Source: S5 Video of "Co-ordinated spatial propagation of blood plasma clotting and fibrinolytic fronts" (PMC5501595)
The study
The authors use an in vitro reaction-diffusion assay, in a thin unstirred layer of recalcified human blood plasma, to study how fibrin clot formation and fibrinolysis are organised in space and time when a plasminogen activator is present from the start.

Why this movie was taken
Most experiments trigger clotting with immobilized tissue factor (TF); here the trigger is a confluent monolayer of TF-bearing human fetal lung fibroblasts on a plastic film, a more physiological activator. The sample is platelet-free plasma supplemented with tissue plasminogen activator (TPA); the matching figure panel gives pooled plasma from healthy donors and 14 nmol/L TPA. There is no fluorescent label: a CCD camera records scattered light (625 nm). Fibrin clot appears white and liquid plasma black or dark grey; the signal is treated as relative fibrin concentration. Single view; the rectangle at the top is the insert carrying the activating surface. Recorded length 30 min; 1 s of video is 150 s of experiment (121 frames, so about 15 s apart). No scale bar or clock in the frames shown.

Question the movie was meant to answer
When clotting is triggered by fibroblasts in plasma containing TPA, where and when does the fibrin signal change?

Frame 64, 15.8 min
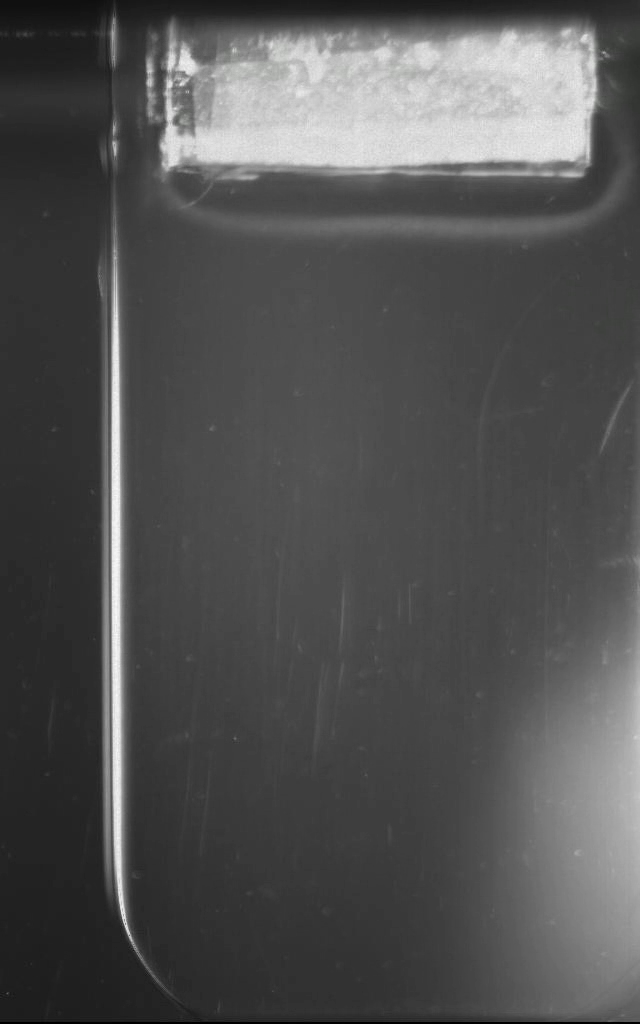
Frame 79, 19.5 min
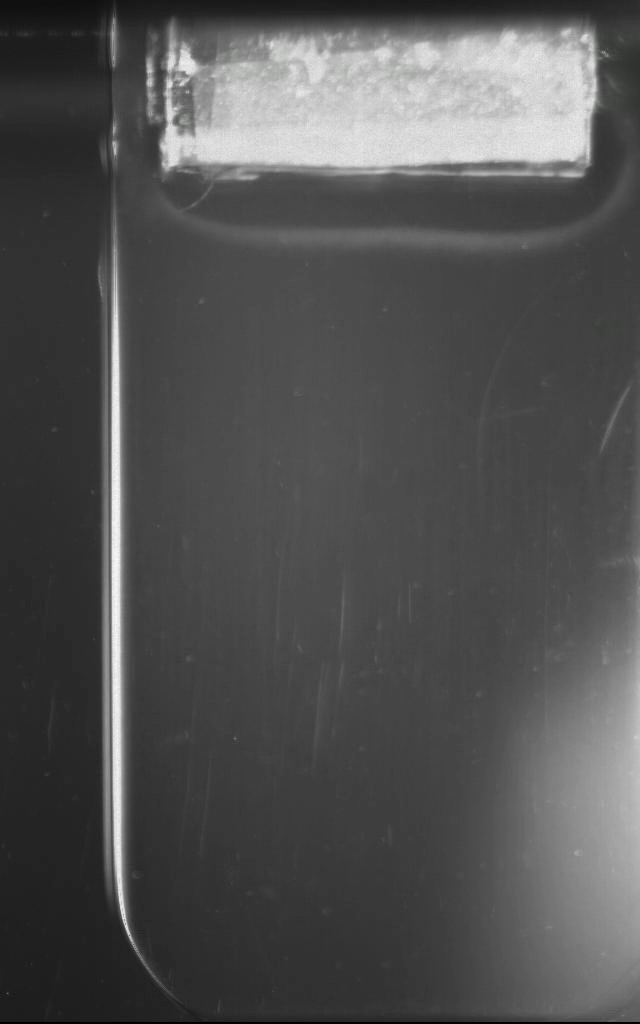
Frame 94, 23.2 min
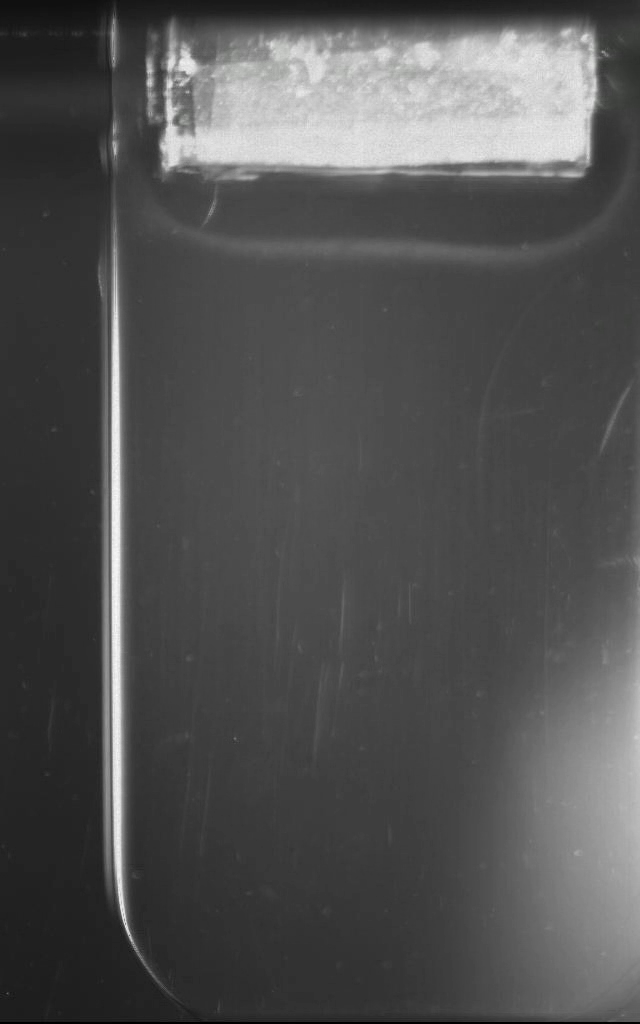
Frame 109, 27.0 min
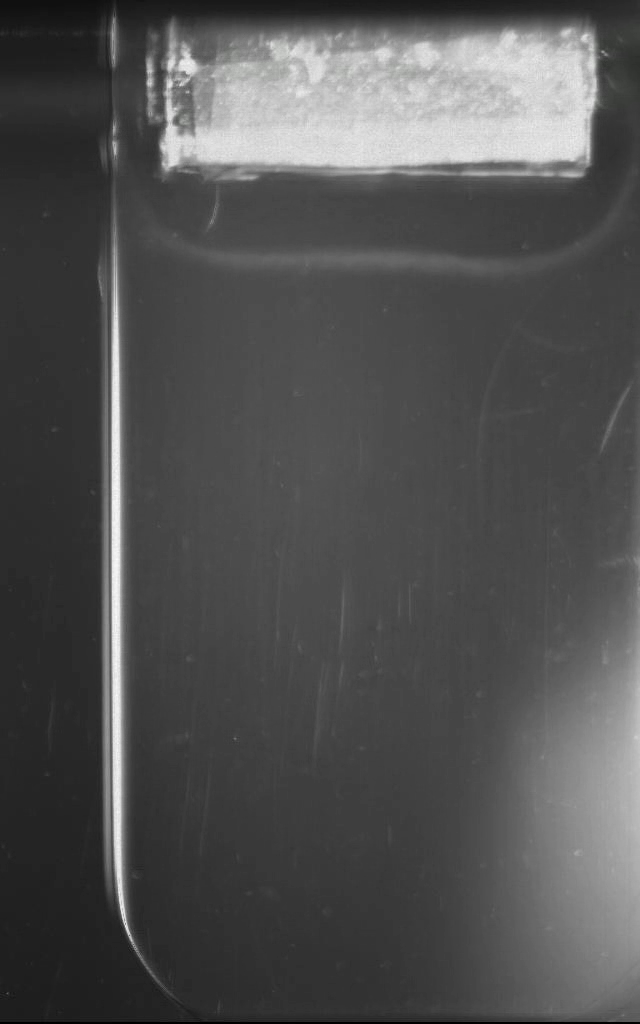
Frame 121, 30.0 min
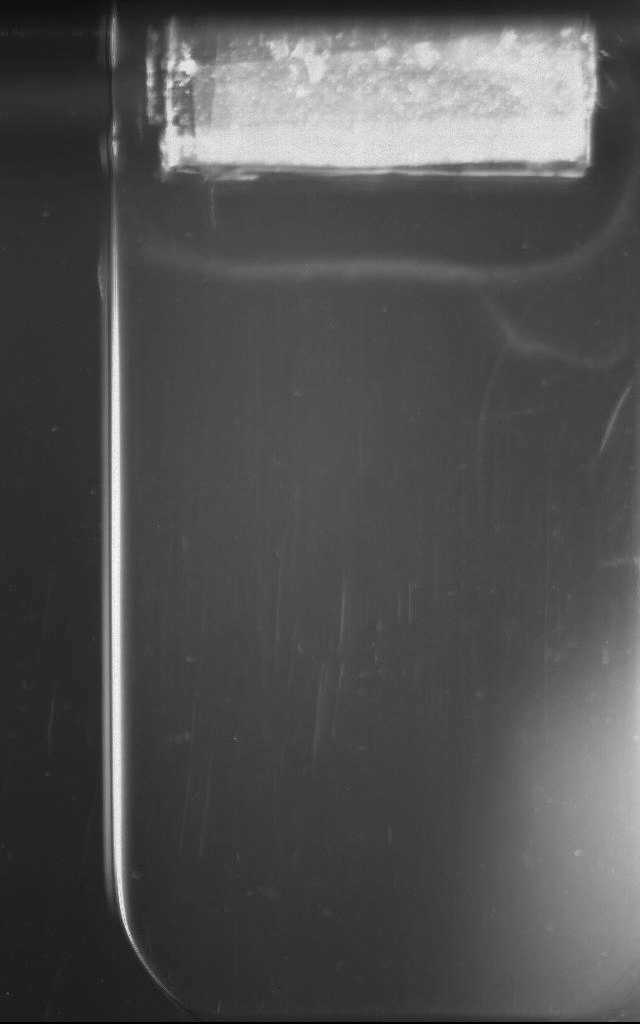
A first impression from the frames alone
Two clotting fronts appear to merge into one outer envelope, while the stretch of main band enclosed by the arc stays weak. From about 28 min the arc grows an arm toward the band. By 30 min the brighter part of the band leads almost continuously into this arm, while the band on the enclosed side is distinctly fainter. Pulses with a refractory wake behave like this when they meet: neither enters plasma the other has already processed, so only the outer envelope continues. In biological terms, the plasma inside the arc may be short of fibrinogen or rich in plasmin because the second clot already passed through it. That would also help explain band weakness on this side, which the notes attributed to spreading round a corner. The weakness predates the arc, so corner geometry remains a rival.

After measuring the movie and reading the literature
Late clot rim near an earlier, vanished clot
In one film of plasma with a clot-dissolving drug, a faint early clot near the right corner vanished, and over ten minutes later a new rim of clot appeared around the same place and nearly joined the main clot band; in a sister film two such fronts did merge into a single outer front.

What cannot be shown comes first. No file here measures fibrinogen or plasmin, so 'spent plasma' is inference, and the pattern of a rim around an old clot is one event in one movie.

The arc the first reader saw is real. It appears at 26.25 min and reaches 17-19 grey levels, while control plasma hardly changes. By the last frame its arm nearly meets the band at the point where band brightness steps down, but a valley remains, 6.5 against about 19 on either side. Fusion is close, not complete.

The enclosed stretch did not stay weak. Until about 13-15 min it was the brightest part of the band, then it dimmed from the corner inward to about half. This begins some 11 min before the arc. The left end of the same band, with no second clot, ends equally faint (0.53), and both ends of S6 weaken. Geometry or film quality is therefore the leading single cause of the dimming. Immobilized-TF movies keep bright right ends, but at shorter distances.

The overlooked event is earlier. A diffuse cloud appears in this place at 2 min, peaks near 6 min and is gone by about 14 min. The arc first lights close to that cloud's faint edge, then moves outward at roughly the main band's speed. Compared with randomly placed copies of the arc, the match is closer than chance for the cloud's faint outline (p=0.002-0.02) but not for its brighter core (p=0.10-0.23), and I chose the test after seeing the data. I give even odds that the early clot shaped the arc. The cloud could also be settling material.

The meeting of fronts has a better test in S4, the one complete collision in five other movies. A ring and the main band touch at about frames 69-77, the inner wall dissolves by frames 89-93, and one bulged outer band continues. Neither passes through the other. This supports the reader's envelope idea more strongly than its own movie does. No other movie shows a late rim after a dissolved clot, but none offers a clear dissolved clot to test; a very faint S6 patch faded without one.

The paper prints the cloud and arc in Fig 3D without comment in the passages I read, and calls the plasma an active medium with two waves. Isolated clots are known in this assay. What is left as new is small: one completed collision of clot-lysis fronts, and one late rim near a vanished clot. This is a new case of expected active-medium behaviour.

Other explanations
(a) Edge, corner or film geometry causes the band weakness: about 50%, now the leading single cause. For: left end of this band 0.68 at 12.5 min and 0.53 at 29.5 min with no cloud; both S6 ends weaken (0.72, 0.65). Against: right end began at 1.23; immobilized-TF movies S1-S3 keep 1.01-1.16 on the right at shorter front distances, which is not a matched control; S4 0.78 right, 0.95 left.
(b) The arc is an unrelated late spontaneous clot: about 25%. For: isolated clots are common here (S3, S4, S6) and known (PMC3909194); footprint match fails at higher contours. Against: it begins as a long curved rim, whereas those start compact.
(c) The early clot's own front persisted below detection: about 30%, compatible with the best explanation. No expanding ring in multi-frame medians from 13.5 to 23 min, but a very faint one would be missed.
(d) Main-band activity crossed the weak zone and lit its far side: about 20%, compatible. For: haze in the zone at 24-25.75 min precedes the rim. Against: the rim lights first away from the band.
(e) Optics, focus or flow: about 5% for the arc. No repeated frames, steady background 72.3-73.3, static scratch subtracted. Flow or sedimentation of the cloud is not excluded: spots visibly drift in S3/S4.

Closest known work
PMC5501595 (source, opened in passages) is nearest: same data, self-sustained clotting then lysis waves from one surface. New beyond it: what happens when two such fronts meet (1 complete event, S4) and a late rim near a dissolved clot (1 event, S5). PMC3909194 (opened in passages): isolated spontaneous clots in the same assay, linked to microparticles and factors IXa/XIa; explains separate centres; I found nothing there on lysis with collision. PMC2636873 (opened in passages): excitable-medium model motivated by coagulation, about flow, not collisions of clot-lysis fronts. PMC7259734: not opened, abstract opening only, coagulation centres from microparticles. Annihilation of colliding pulses with refractory wakes is established knowledge, not checked in a paper here.

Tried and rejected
Hidden ring between cloud and arc: none seen in medians for 13.5-23 min. Random shift/rotation test of the footprint match: passes for low contours, fails for higher ones, so the claim and its probability were lowered. Search for other dissolve-then-relight clots: none in S1-S4, S6 (most listed blobs are weak background drift). S6 early corner spot: contaminated by the advancing band and uneven background, inconclusive. Ray-based corner comparison in S6 spoiled by bubbles and glare, replaced by bottom-edge columns. Arc sprouting from the band: rejected, it lights first away from the band. Fibrinogen versus plasmin: not testable from scatter.

